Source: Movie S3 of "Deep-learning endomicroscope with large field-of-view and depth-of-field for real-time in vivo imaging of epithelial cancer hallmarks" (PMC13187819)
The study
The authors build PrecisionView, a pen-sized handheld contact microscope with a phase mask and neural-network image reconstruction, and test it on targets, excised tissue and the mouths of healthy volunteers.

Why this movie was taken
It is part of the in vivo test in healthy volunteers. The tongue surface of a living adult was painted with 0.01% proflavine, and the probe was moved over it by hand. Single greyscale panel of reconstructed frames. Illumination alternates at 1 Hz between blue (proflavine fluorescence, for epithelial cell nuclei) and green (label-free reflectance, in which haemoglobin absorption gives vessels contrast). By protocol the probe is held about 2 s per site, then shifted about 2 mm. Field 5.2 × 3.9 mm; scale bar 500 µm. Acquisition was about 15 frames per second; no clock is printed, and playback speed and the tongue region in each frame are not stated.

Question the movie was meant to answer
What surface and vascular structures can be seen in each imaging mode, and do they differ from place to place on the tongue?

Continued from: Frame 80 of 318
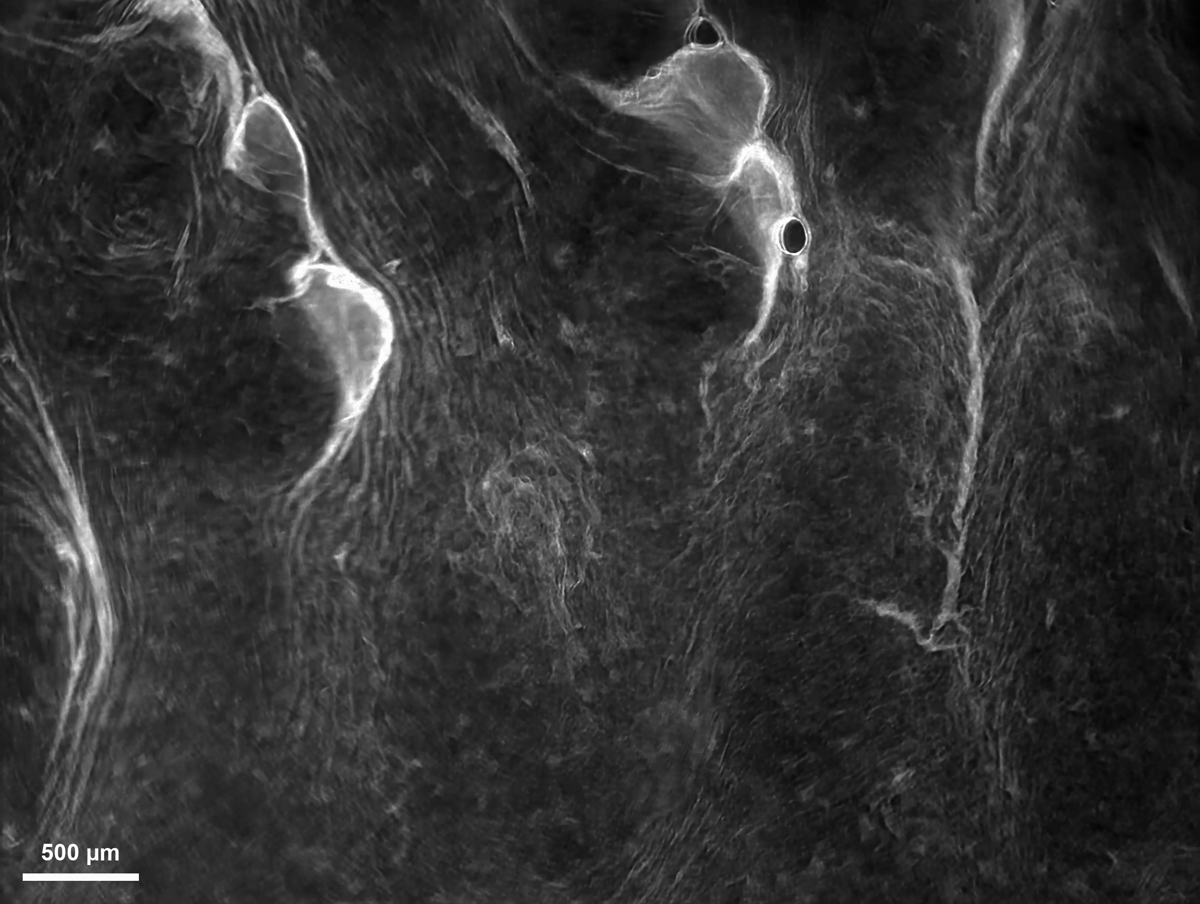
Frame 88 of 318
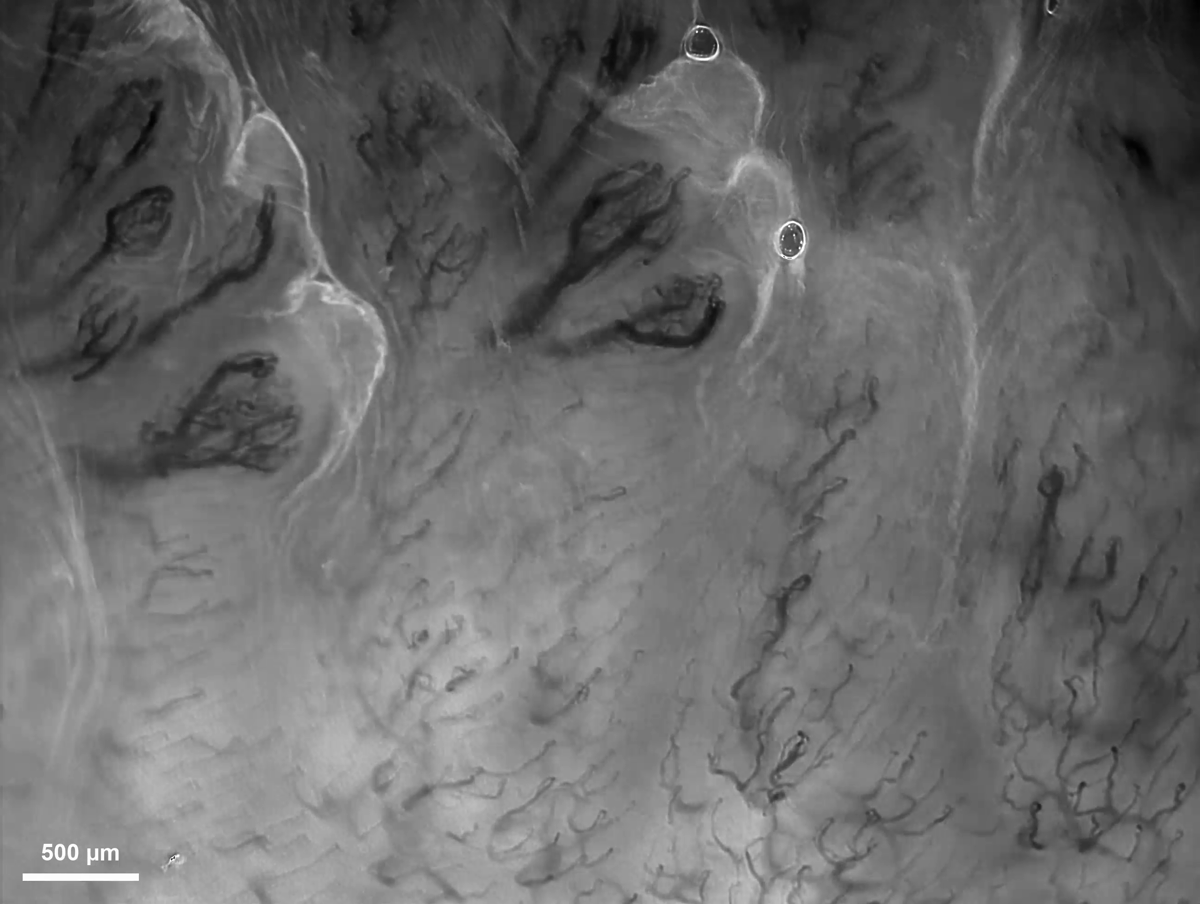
The tongue barely moves for about half a second, so the unchanged fluorescence shows no visible drainage of stained fluid and no spread of dye. In the last frame both illuminations overlap, and the capillaries return under the stain. The papillary tufts stay full and branched beside the same pockets, with no sign that steady contact empties them.

The new clue is a shared tilt. The fungiform-like tufts and many slender hairpins in the neighbouring mucosa lean the same way, toward the side where the pockets lie. Probe pressure or drag may be laying the papillae over, though papillae can lean naturally.

The small loops lie beside the whorl rather than beneath its centre, so I overstated their overlap. They are offset in the same direction as tufts from pockets, so the whorl could still be the frayed keratin of a tilted papilla. The fine lines below the nearest pocket follow a capillary-poor strip, like the long crease, which supports folds between vascular ridges. Blood flow and nuclei remain unresolved.

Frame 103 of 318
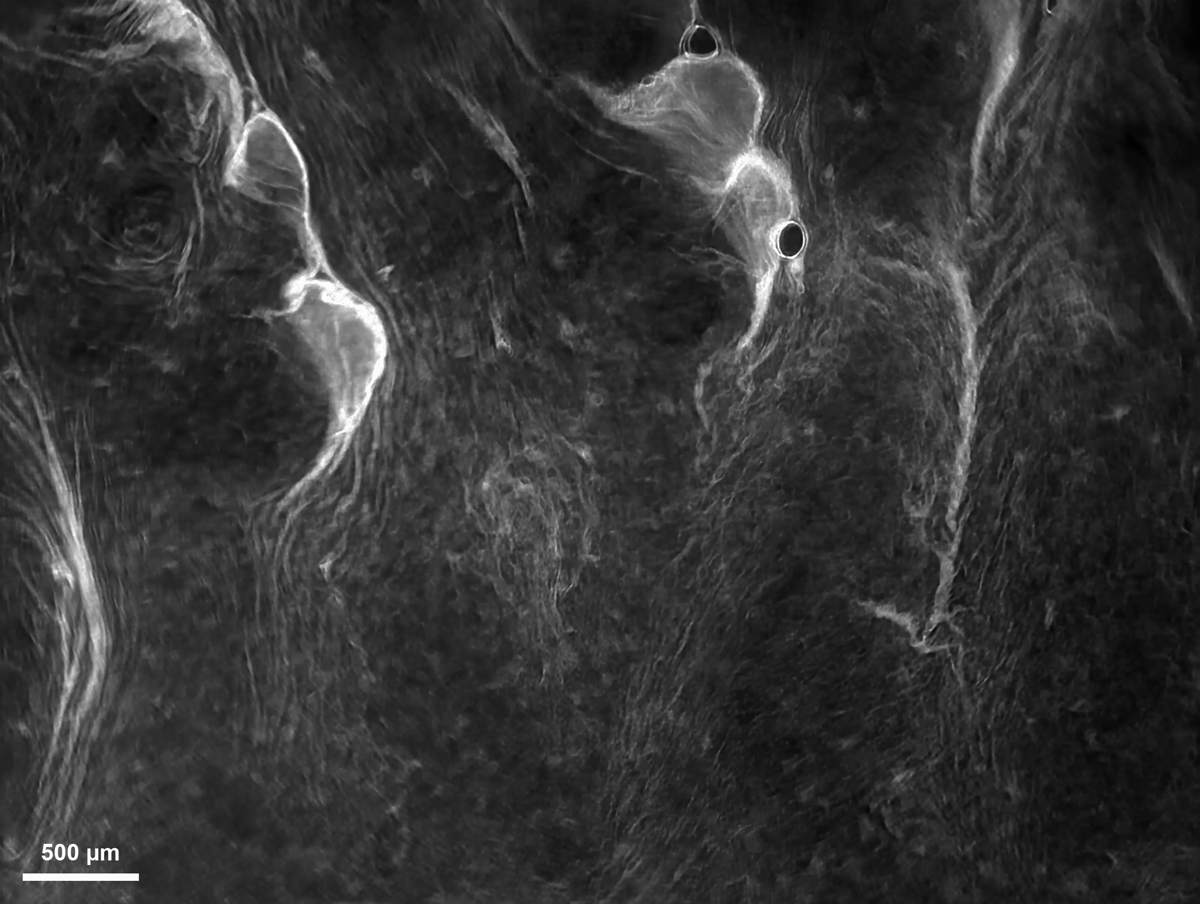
The papillae and their blood supply stay steady through about a second of near-stationary contact, covering one full green phase and the return to blue light. Thick trunks and fine loops keep their calibre, so the probe causes no detectable emptying or filling. The stained pockets return with the same outlines, and the probable bubbles hold their places, as expected if fluid is trapped in crevices.

One small tuft differs from its neighbours: concentric stained rings, about 0.4 mm across, lie almost directly over it. They are probably wrinkles or keratin layers on a papilla seen nearly end-on, so my shared tilt does not apply equally to every papilla.

Between the main tuft groups, looser capillary bushes have slimmer stems and only fine parallel surface lines, with no large pocket. They may supply smaller or flatter papillae, so the contrast between dense tufts and simple hairpins looks graded rather than sharp. Individual nuclei and blood flow remain unresolved.

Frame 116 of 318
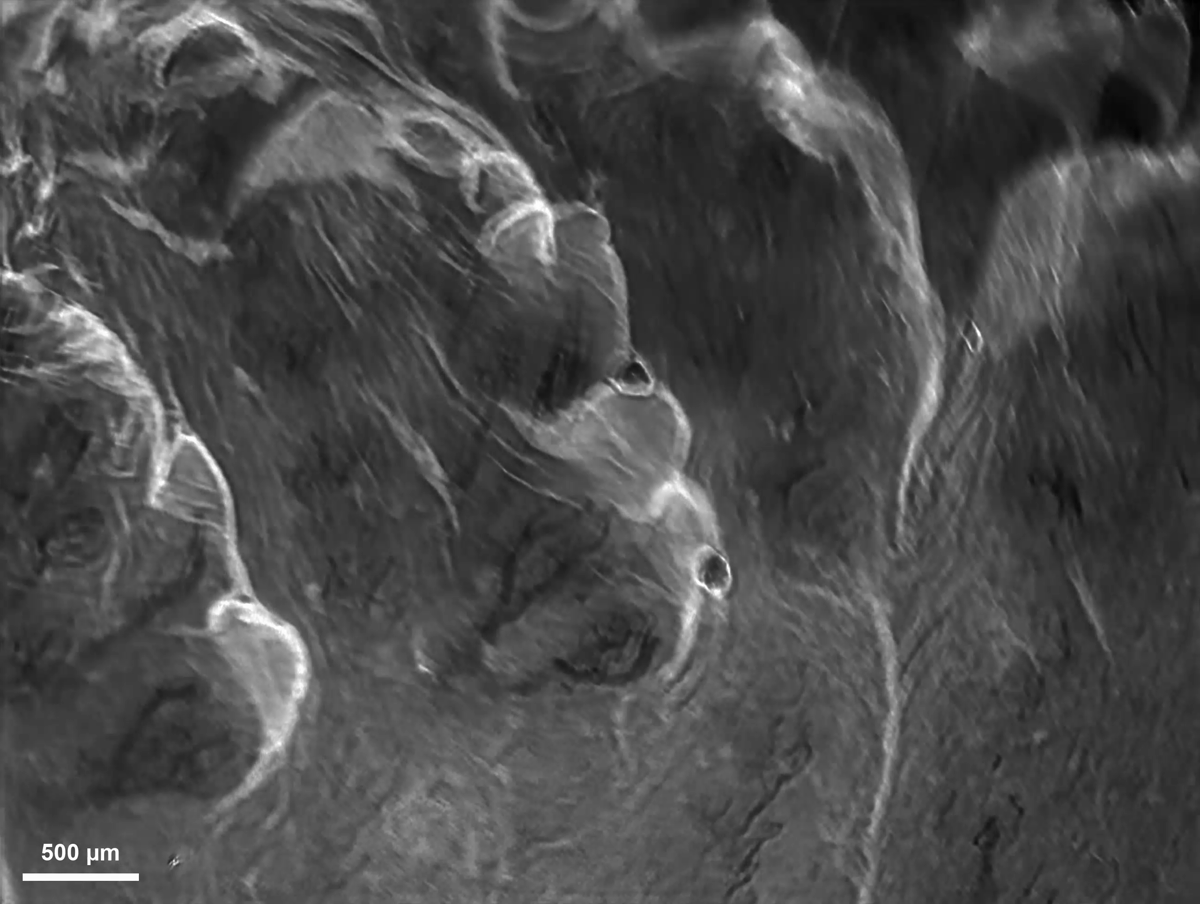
The tongue slides about 1.5 mm under the probe, fastest mid-interval and slowing by the end, bringing in mucosa with larger, more crowded folds. The known pockets and their two probable bubbles travel with the tissue, keeping their outlines and spacing. This strengthens the idea that fluid and gas are trapped in the tongue's own crevices, since material free under the probe would probably smear or lag.

The nearest pocket now proves to be one link in a scalloped, stained chain about 2 mm long, bordering several rounded dark areas. So I was too narrow in treating pockets as separate collections under single papillae: they probably share a groove along a row. Farther across, two broad stained margins converge on a cleft holding another probable bubble. Such long folds keep foliate papillae possible beside the fungiform reading.

As both lights overlap at the end, tufts reappear in the familiar dark areas, still filled. Vessels in the new folds are not yet clear enough to classify them.

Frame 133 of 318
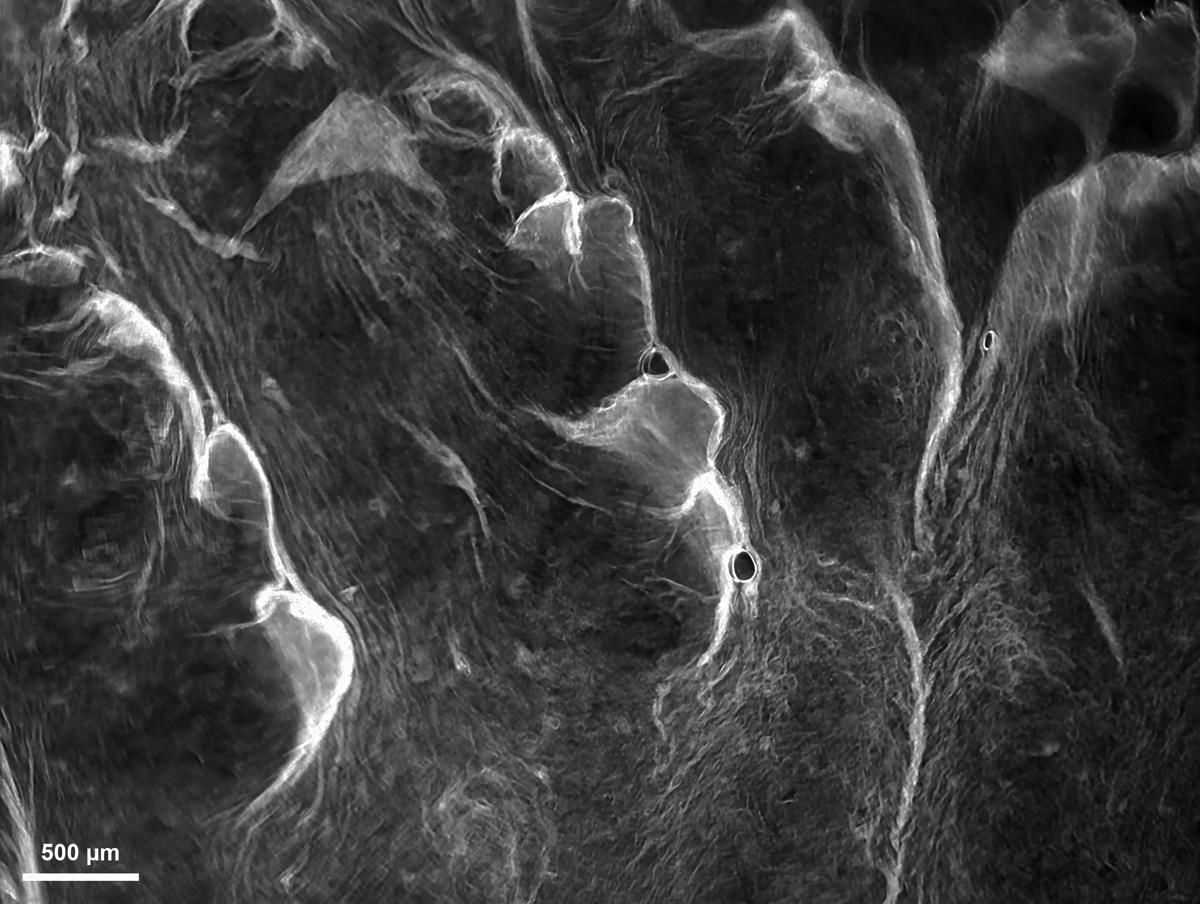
The papillae keep their blood supply unchanged through a full green phase of contact, and the newly entered folds can now be read against the stain as blue light returns. After its slide the surface creeps back by about 0.1 mm, unevenly, some parts moving 0.06 mm and others 0.2 mm. Elastic recoil of soft tissue would do this, although a small return of the probe could too.

The broad stained margin borders a rounded papilla about 0.6 mm wide, with a coil of vessels near its tip and a curtain of fine loops below. This fits a fungiform papilla, and its rim again holds stain. Across the cleft, another tuft of long parallel loops has its stained margin on the opposite side, facing the first. The shared overhang I described therefore does not extend here: two raised structures probably meet over one crevice. A slim vessel bundle lies in that gap, so a narrow ridge may stand within it.

The bubbles keep their outlines and spacing, supporting trapped gas. Dense tufts again give way to sparse hairpins in the flatter mucosa, where wispy stained lines replace pockets. Tuft calibre does not visibly change; nuclei and blood flow remain unresolved.

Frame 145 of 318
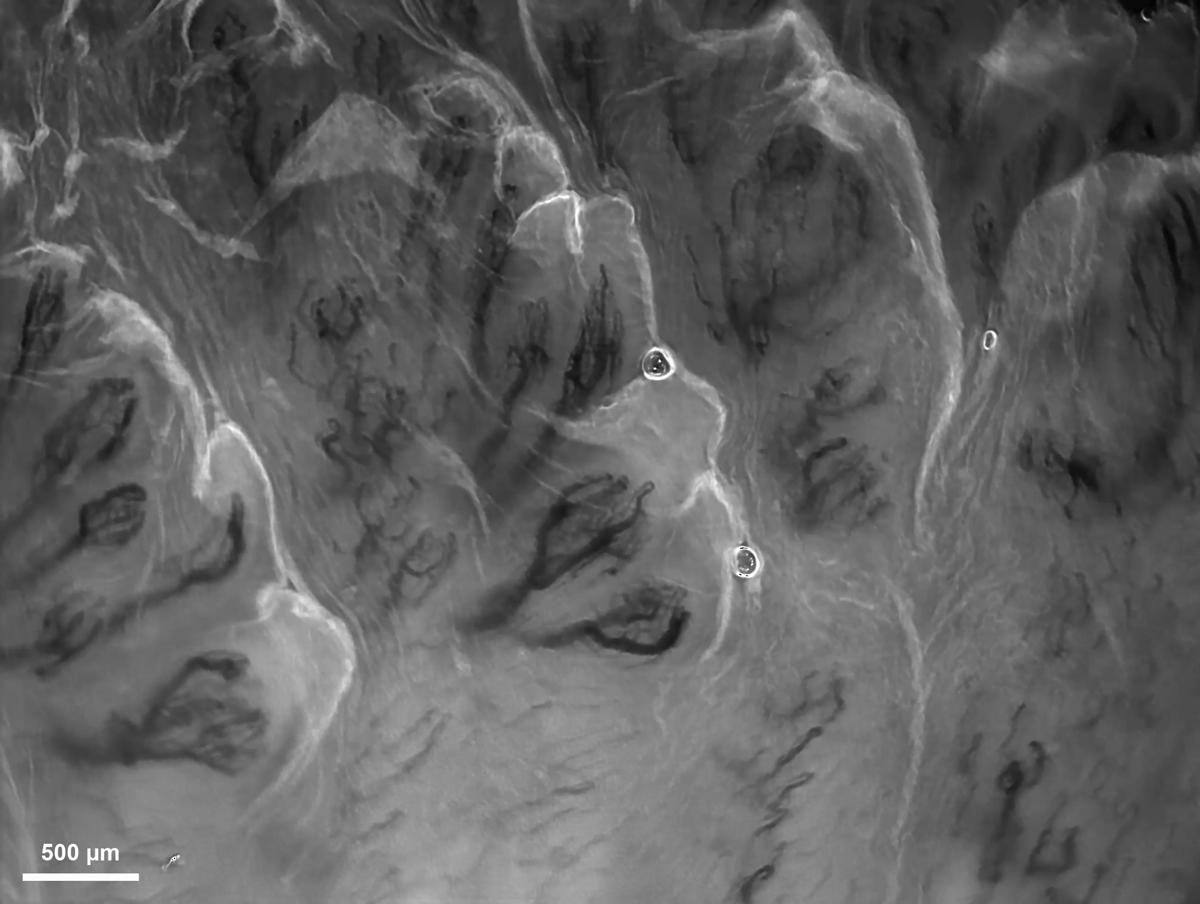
The tongue stays still through almost a second of contact. The stained pockets neither drain nor spread, and when both lights overlap at the end, the papillary tufts are still filled. The probable bubbles hold position and turn from dark holes into bright-rimmed circles, as gas reflecting green light at its surface would.

The tufts also show depth: their trunks are broad and blurred at the base, and their branches sharpen toward the pockets. Blood probably enters deep in each papilla and rises obliquely into superficial loops, which supports the tilt. The larger hazy pockets show few or no vessels, consistent with fluid lying beside the vascular core.

Beyond the cleft, a stained line continues along a vessel-poor strip, roughly 0.5 mm from capillaries on either side, extending the groove pattern into flatter mucosa. A concentric whorl there has only sparse, slender vessels, so I relied too much on rings as a sign of a papilla. Nuclei and blood flow remain unresolved.

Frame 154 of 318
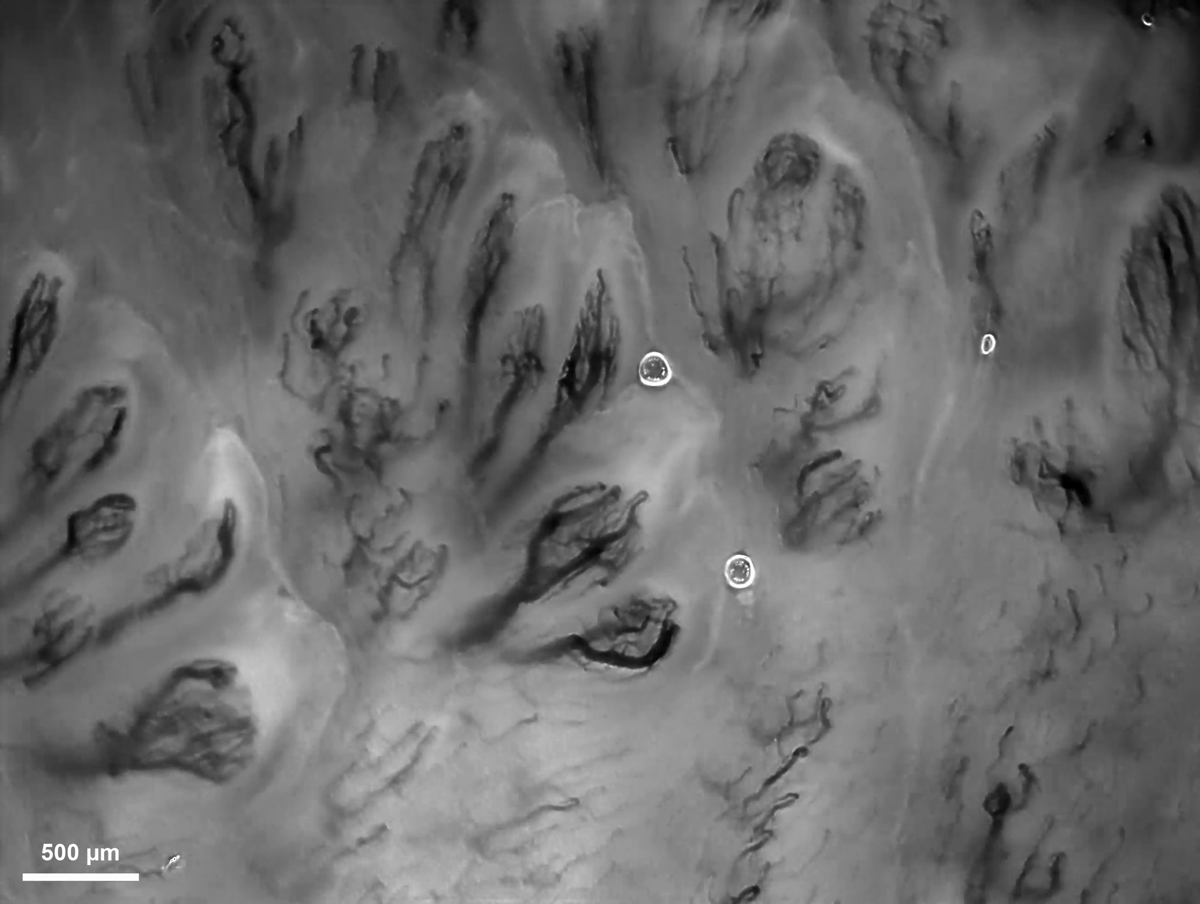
The papillae stay almost still and keep their vessels full under steady contact, drifting less than about 0.1 mm, so pure green light now gives the clearest view of how each is supplied. In the rounded papilla beside the cleft, a coil about 0.25 mm across caps the tip while fine loops line the sides and converge toward a dark base. This basket suggests capillaries rising beneath the surface epithelium around a less vascular core. Across the cleft, one cluster radiates from a dark centre, probably a feeding vessel rising almost straight toward the probe, so tilt varies locally. The slim bundle in the cleft is about 0.1 mm wide, consistent with a narrow ridge.

The stained pockets do not all behave alike: some vanish in green light, while those nearest the leaning tufts remain pale. Clear stained fluid alone should scatter little, so my fluid reading was too simple; thicker keratin, cell-rich mucus or reflection from a sloping surface probably contributes. Blood flow remains unresolved.

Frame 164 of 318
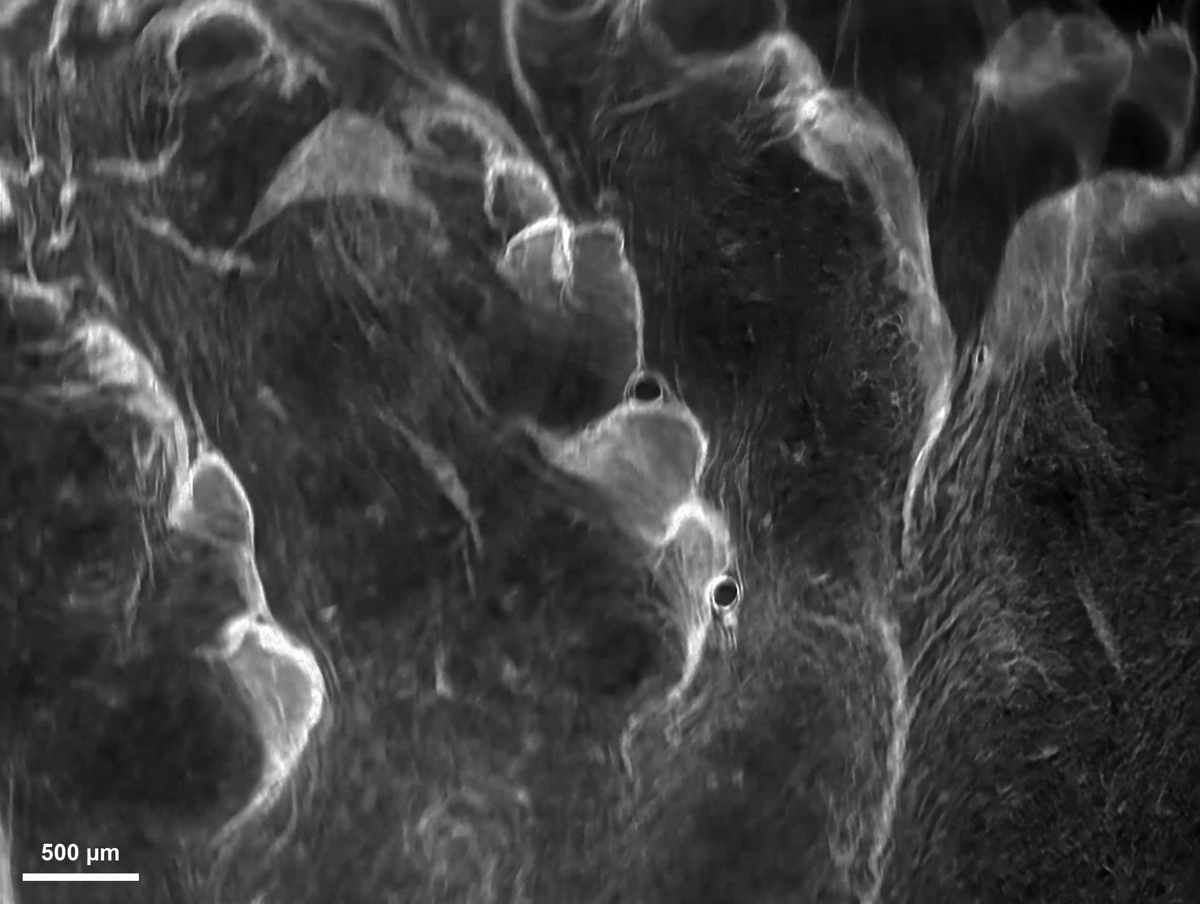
The papillae keep their arrangement as blue light replaces green, and stain again fills the spaces beside the tufts. While both lights overlap, the tufts are still filled inside their dark areas. A veil about 0.7 mm wide, with a smooth curved edge, is bright in fluorescence but had no clear counterpart in green. It is therefore probably a thin, weakly scattering film of stained saliva or mucus.

Contact may explain the pattern better than overhang alone: where papillae press against the probe, dye is probably squeezed out, while gaps between them stay filled. That suits the smooth pocket edges and the bubbles lodged there, although pockets that stayed pale in green still suggest added keratin or mucus.

Fine lines converge toward the cleft, as folds dipping into a groove would. At the end, the tissue shifts about 0.07 mm and detail softens, so the blur reflects motion or altered contact. Nuclei remain unresolved.

